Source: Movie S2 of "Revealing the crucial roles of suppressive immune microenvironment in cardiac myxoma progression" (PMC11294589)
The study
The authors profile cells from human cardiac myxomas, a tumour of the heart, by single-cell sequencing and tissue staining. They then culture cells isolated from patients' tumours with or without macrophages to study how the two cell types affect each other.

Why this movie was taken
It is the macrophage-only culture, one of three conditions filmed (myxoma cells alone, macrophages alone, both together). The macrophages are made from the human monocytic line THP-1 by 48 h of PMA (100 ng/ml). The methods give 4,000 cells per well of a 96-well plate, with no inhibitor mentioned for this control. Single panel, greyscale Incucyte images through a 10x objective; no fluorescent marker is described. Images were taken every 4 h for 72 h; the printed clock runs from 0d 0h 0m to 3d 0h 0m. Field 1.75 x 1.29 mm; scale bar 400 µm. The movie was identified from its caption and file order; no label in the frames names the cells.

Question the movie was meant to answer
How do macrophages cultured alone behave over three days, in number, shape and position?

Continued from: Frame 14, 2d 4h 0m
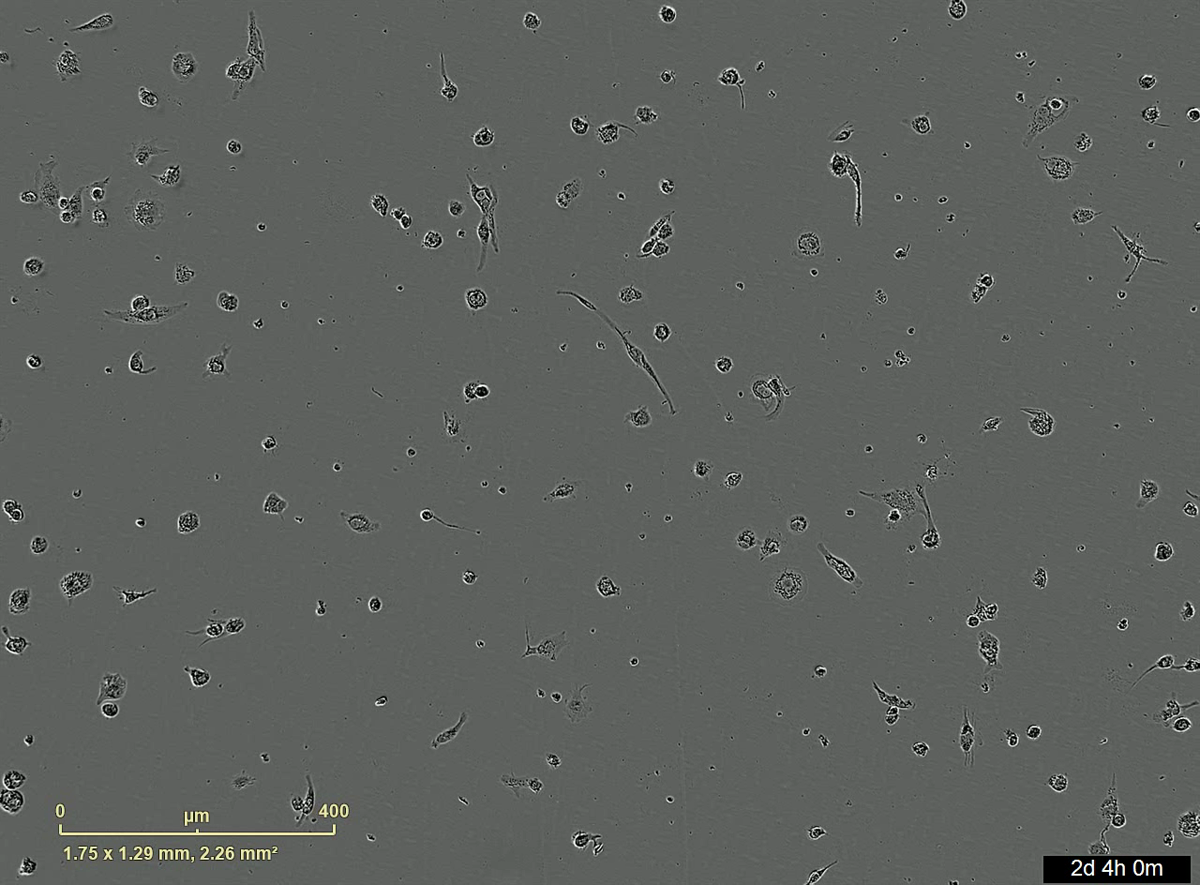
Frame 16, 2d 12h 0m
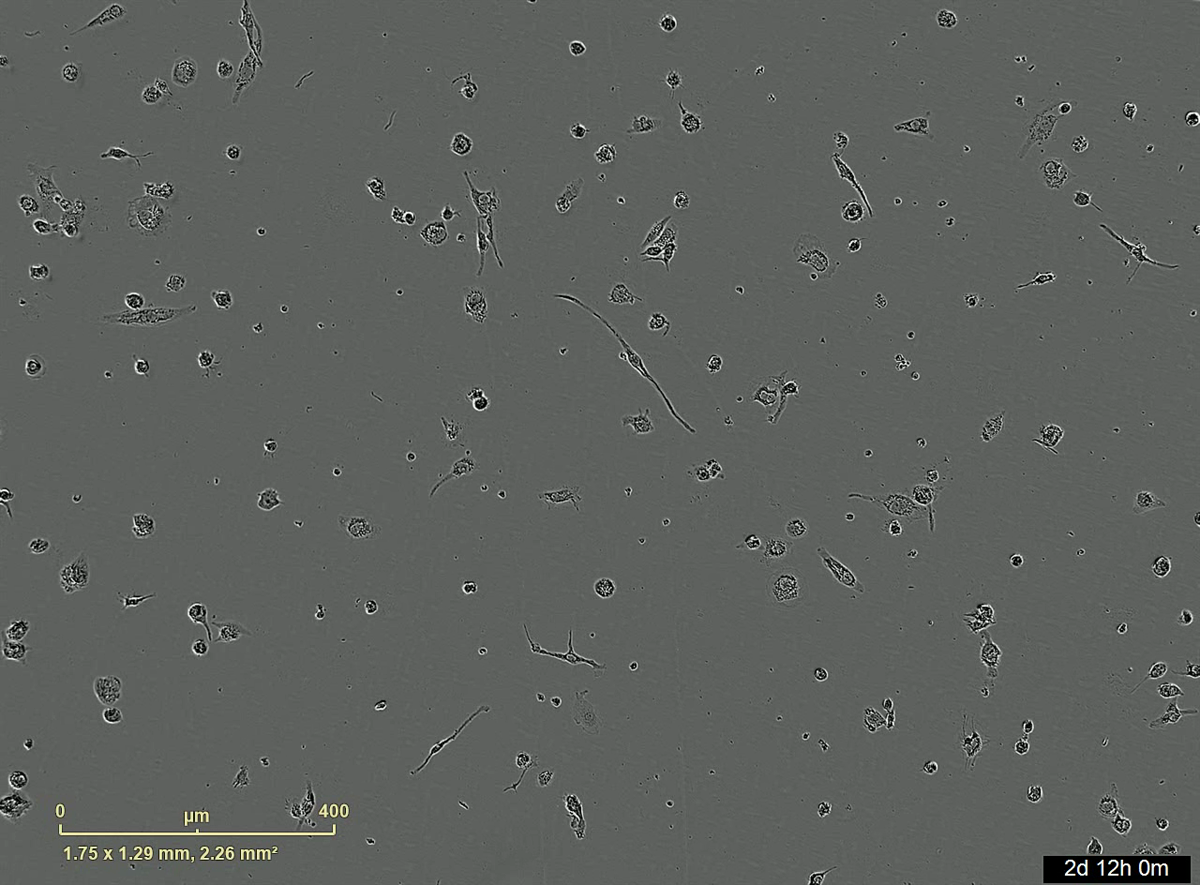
Elongation in these macrophages now looks like several behaviours, from stretching to travel and reversal. The central spindle keeps lengthening, from roughly 250 to 285 µm over 8 hours, with its body staying put near the middle and mainly one end advancing, so it probably pulls against a firm far adhesion. A lower-centre spindle roughly doubles, from about 70 to 150 µm, and a nearby flat cell thins into a branched form.

The tailed cell left of centre crawls on in a new direction, and its new tail ends where its body lay 4 h earlier, supporting retention of the rear. But beside the branched flat cell, the body that seemed to have travelled away is back near its tail's far end by 56 h, so that tail was also a route for reversal, not only a trace of travel. At upper right, a round cell probably slides about 70 µm along its elongated neighbour.

Cell number looks similar, with no clear division or large aggregate.

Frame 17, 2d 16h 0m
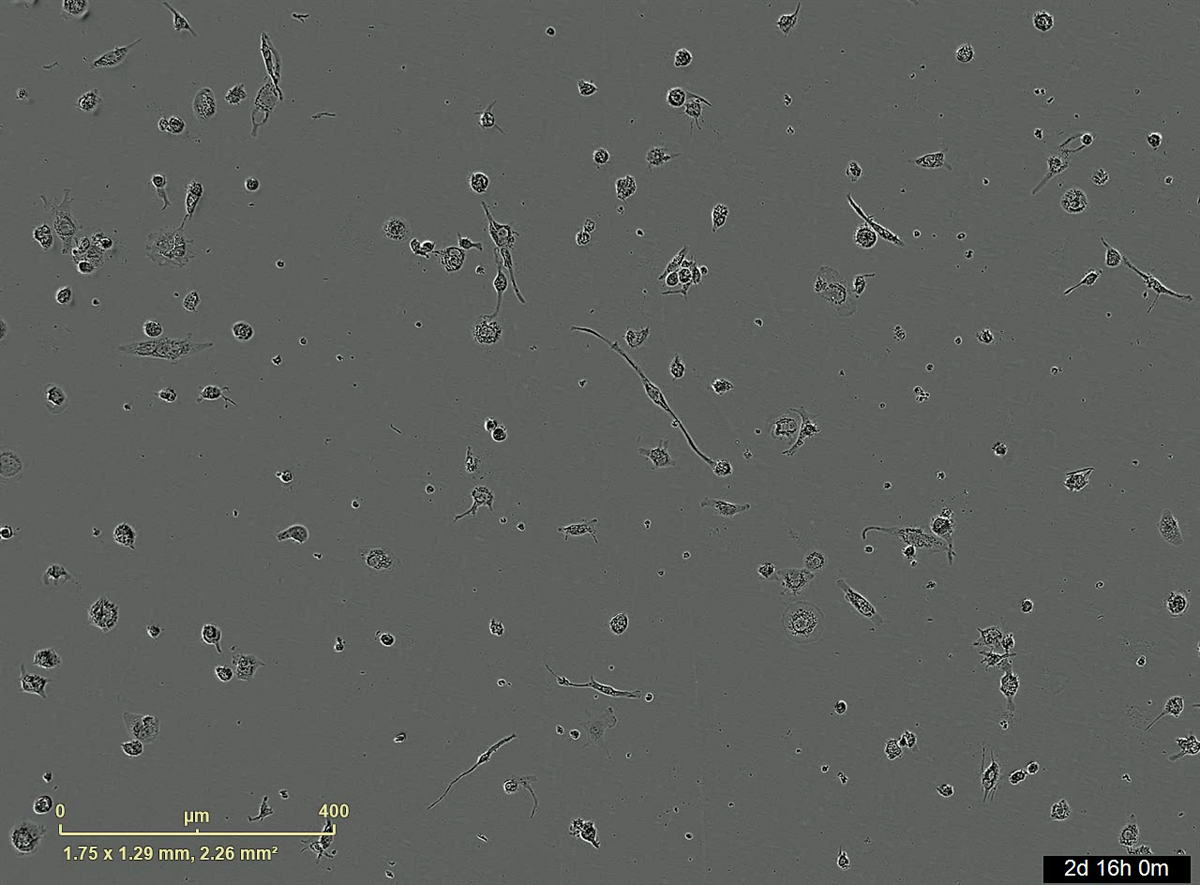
Shape changes in these macrophages include more even spreading all round the cell, not only elongation. The granular round cell beside the oblique lower-right spindle holds a thin circular rim about 60 µm across, and in the upper-centre group an oval granular cell flattens into a disc about 40 µm wide. A flat cell at upper right keeps a broad, thin apron. Actin is probably pushing these edges outward in all directions, without a dominant front, and the steady rim suggests that outward push and inward pull are in balance. By contrast, a compact cell in the left half becomes comma-shaped, with a broad end and narrow tail, as if it has chosen a front.

The central spindle stops lengthening at roughly 285 µm, perhaps limited by membrane or cortical tension. A round body now sits at its tip. It is probably one of a nearby pair that separated, having moved about 50 µm while its partner flattened, though a swelling of the tip is possible. Elsewhere, the three-armed lower-centre cell loses a branch, and a small left-hand spindle apparently rounds up.

Contacts rearrange, but number looks similar once the field's shift of about 55 µm is allowed for, with no clear division or large aggregate.

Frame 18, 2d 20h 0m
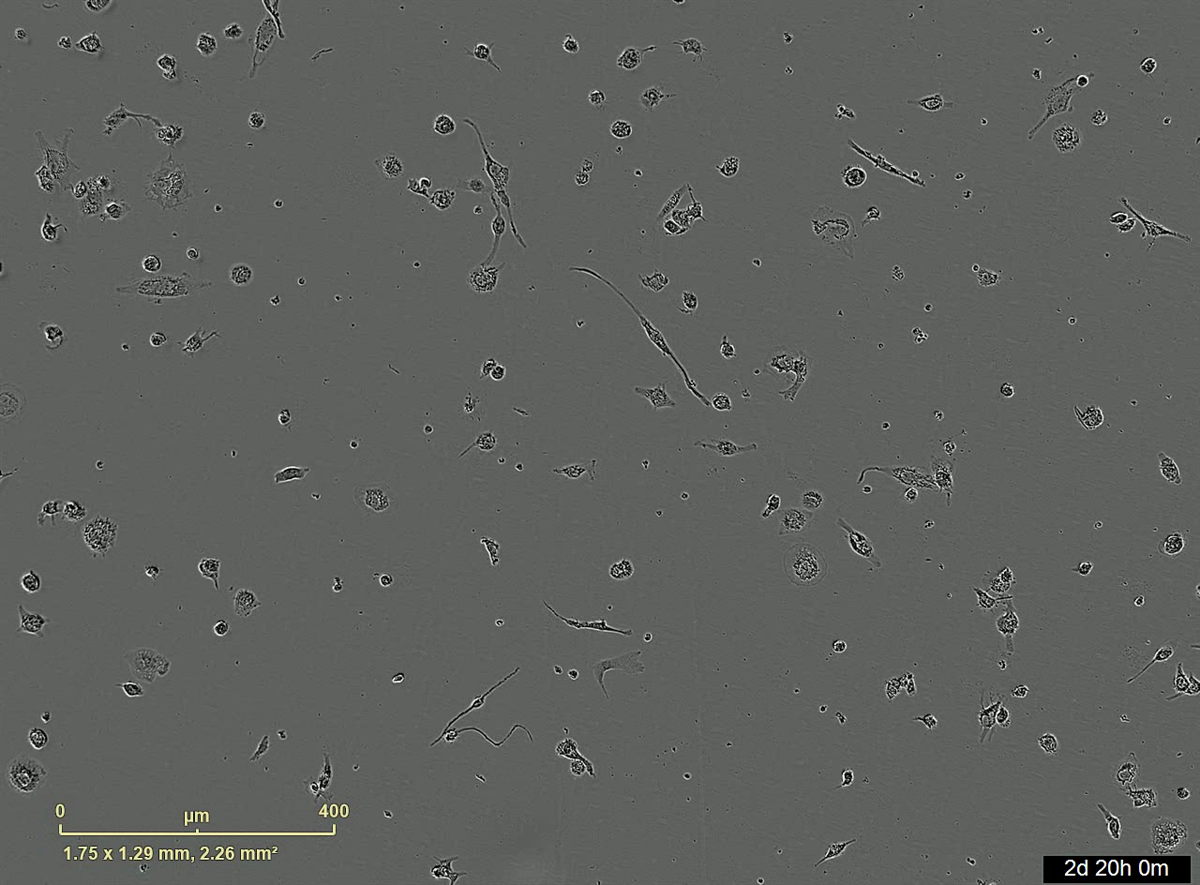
Migration and anchorage now part clearly in these macrophages: one crawls away while its rear stays attached, others remodel in place. Beside the lower-centre spindle, the tailed cell probably crawled about 90 µm to touch it. A wavy process of roughly 130 µm leads back toward its old site, its bends suggesting that the tail has lost tension.

The comma-shaped cell has become a two-pointed spindle without travelling, so my reading that it had chosen a front was premature. The central spindle stays near 285 µm, and a narrow gap now separates its tip from the round body, favouring a neighbouring cell over a swelling. The round cell beside the branched flat one spreads into a ragged-edged form, while the granular cell near the lower-right spindle keeps its circular rim. At right, a tailed cell has probably shortened and joined the round cell beside its elongated neighbour.

The whole field shifted about 85 µm, so cells entering or leaving it are not births or losses. No clear division or large aggregate appears.

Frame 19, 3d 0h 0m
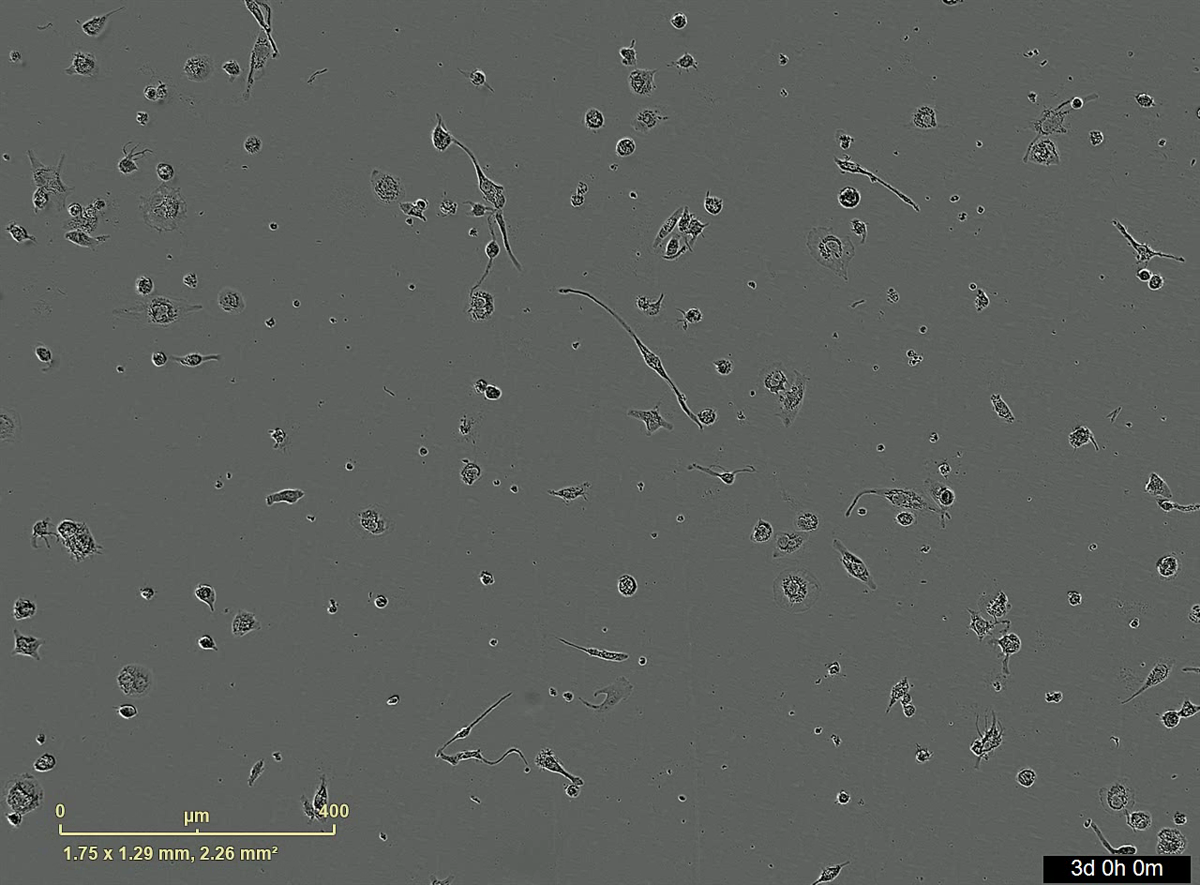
The macrophages finish the three days still remodelling and reversing, without building a population or a cluster. The cell that crawled to the lower-centre spindle now has its body drawn out along its own wavy process, whose far end has barely moved. It is probably flowing back toward a retained adhesion, so my clear split between migrating and anchored cells was too sharp. The ragged cell beside the branched flat one has drawn in to a dense, round body with a thin apron, so its spreading was also reversible.

Other states hold: the central spindle stays near 285 µm, its tip again close to the round neighbour, and the granular cell keeps its circular rim. At upper centre, an elongated cell's process now reaches a formerly separate round cell.

Over 72 h the number of separate cells falls modestly, by about 15–25%, while the plastic they cover grows by about 40%: fewer macrophages, each taking up more surface. I see no clear division, consistent with PMA-induced cell-cycle exit (in other THP-1 cultures fewer than 10% of cells lie between G1 and G2 DNA content by 24 h of PMA, PMC7347797). Death, detachment and cells joining into groups probably all contribute to the fall. Alone, these cells spread, make local contacts and mostly stay scattered.

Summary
These cells, probably THP-1 macrophages after PMA treatment, work as individuals that repeatedly grip, stretch, crawl and let go. At 0 h most are compact and round, and only about 5% of cell-sized bodies are clearly elongated. By 12 h some have broken symmetry, and by 28 h nearly 20% are elongated, a share that then changes little. Spreading goes on: the area covered grows by about 40% over 72 h. Some cells hold a spindle shape for a day or more, while others round up, turn or reverse within 4–8 h. From about 40 h a few probably crawl while their rears stay attached, leaving tails. The central spindle holds near 85 µm from 4 to 28 h, grows from roughly 105 µm at 36 h to 285 µm at 60 h, then holds to 72 h. Late on, some cells spread evenly with thin rims.

This fits protrusion, probably actin-driven, competing with myosin contraction and slow-releasing adhesions, but no molecule was imaged. In other work, mouse macrophages lacking RhoA and RhoB move their bodies but fail to retract their tails (PMC4848558), so weak or late Rho signalling at the rear is one possible cause here. Uneven PMA differentiation may explain the variety. Tails also served as return routes (56 h and 72 h), so travel and anchorage are not separate cell types.

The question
The movie answers it partly. Shape is clearest: macrophages become elongated, branched or flattened, although many stay compact. Position: a typical cell's centre shifts only about 5 µm in 4 h and the more mobile tenth 20–30 µm or more, a rough estimate because 4 h gaps limit tracking. Contacts and small groups form, but cells stay spread out, with no large aggregate by 72 h. Number falls modestly: in the same area of plastic I counted about 155 cells at 0 h and 129 at 72 h, and automatic counts fell by about 25%, with a clear step between 12 and 20 h. No clear division is seen. At least two cells probably die in view (4–12 h and 40–52 h); detachment, touching cells counted as one and cells crossing the field edge could also contribute. As a control, it shows macrophages spreading and touching without myxoma cells, and slowly thinning in number; it cannot show what myxoma cells change.

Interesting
1. The central spindle stretches for about a day, then stops near 285 µm (36–72 h). Membrane supply, cortical tension or firm end adhesions may set the limit. The lengthening is clear; the cause is a guess. Imaging every few minutes with labelled actin and paxillin, plus myosin or microtubule inhibitors, would test this.

2. Some cells seem to return along their own tails (56 and 72 h). A retained adhesion could act as a tether or a ready path back. I am moderately sure, because identities could be confused between images. Sparse nuclear and membrane labels with faster imaging would settle it; disturbing integrin or talin should reduce returns.

3. Remains of a dead cell are not cleared. A round cell at right of centre blebs and breaks up between 4 and 8 h, and its granular clump then sits unchanged to 72 h although living macrophages pass close by. I am fairly sure of the death and the persistence. Poor clearance by these macrophages is a guess from one corpse; the clump may simply not display an "eat me" signal. Annexin V staining and feeding pH-sensitive apoptotic cells would test this.

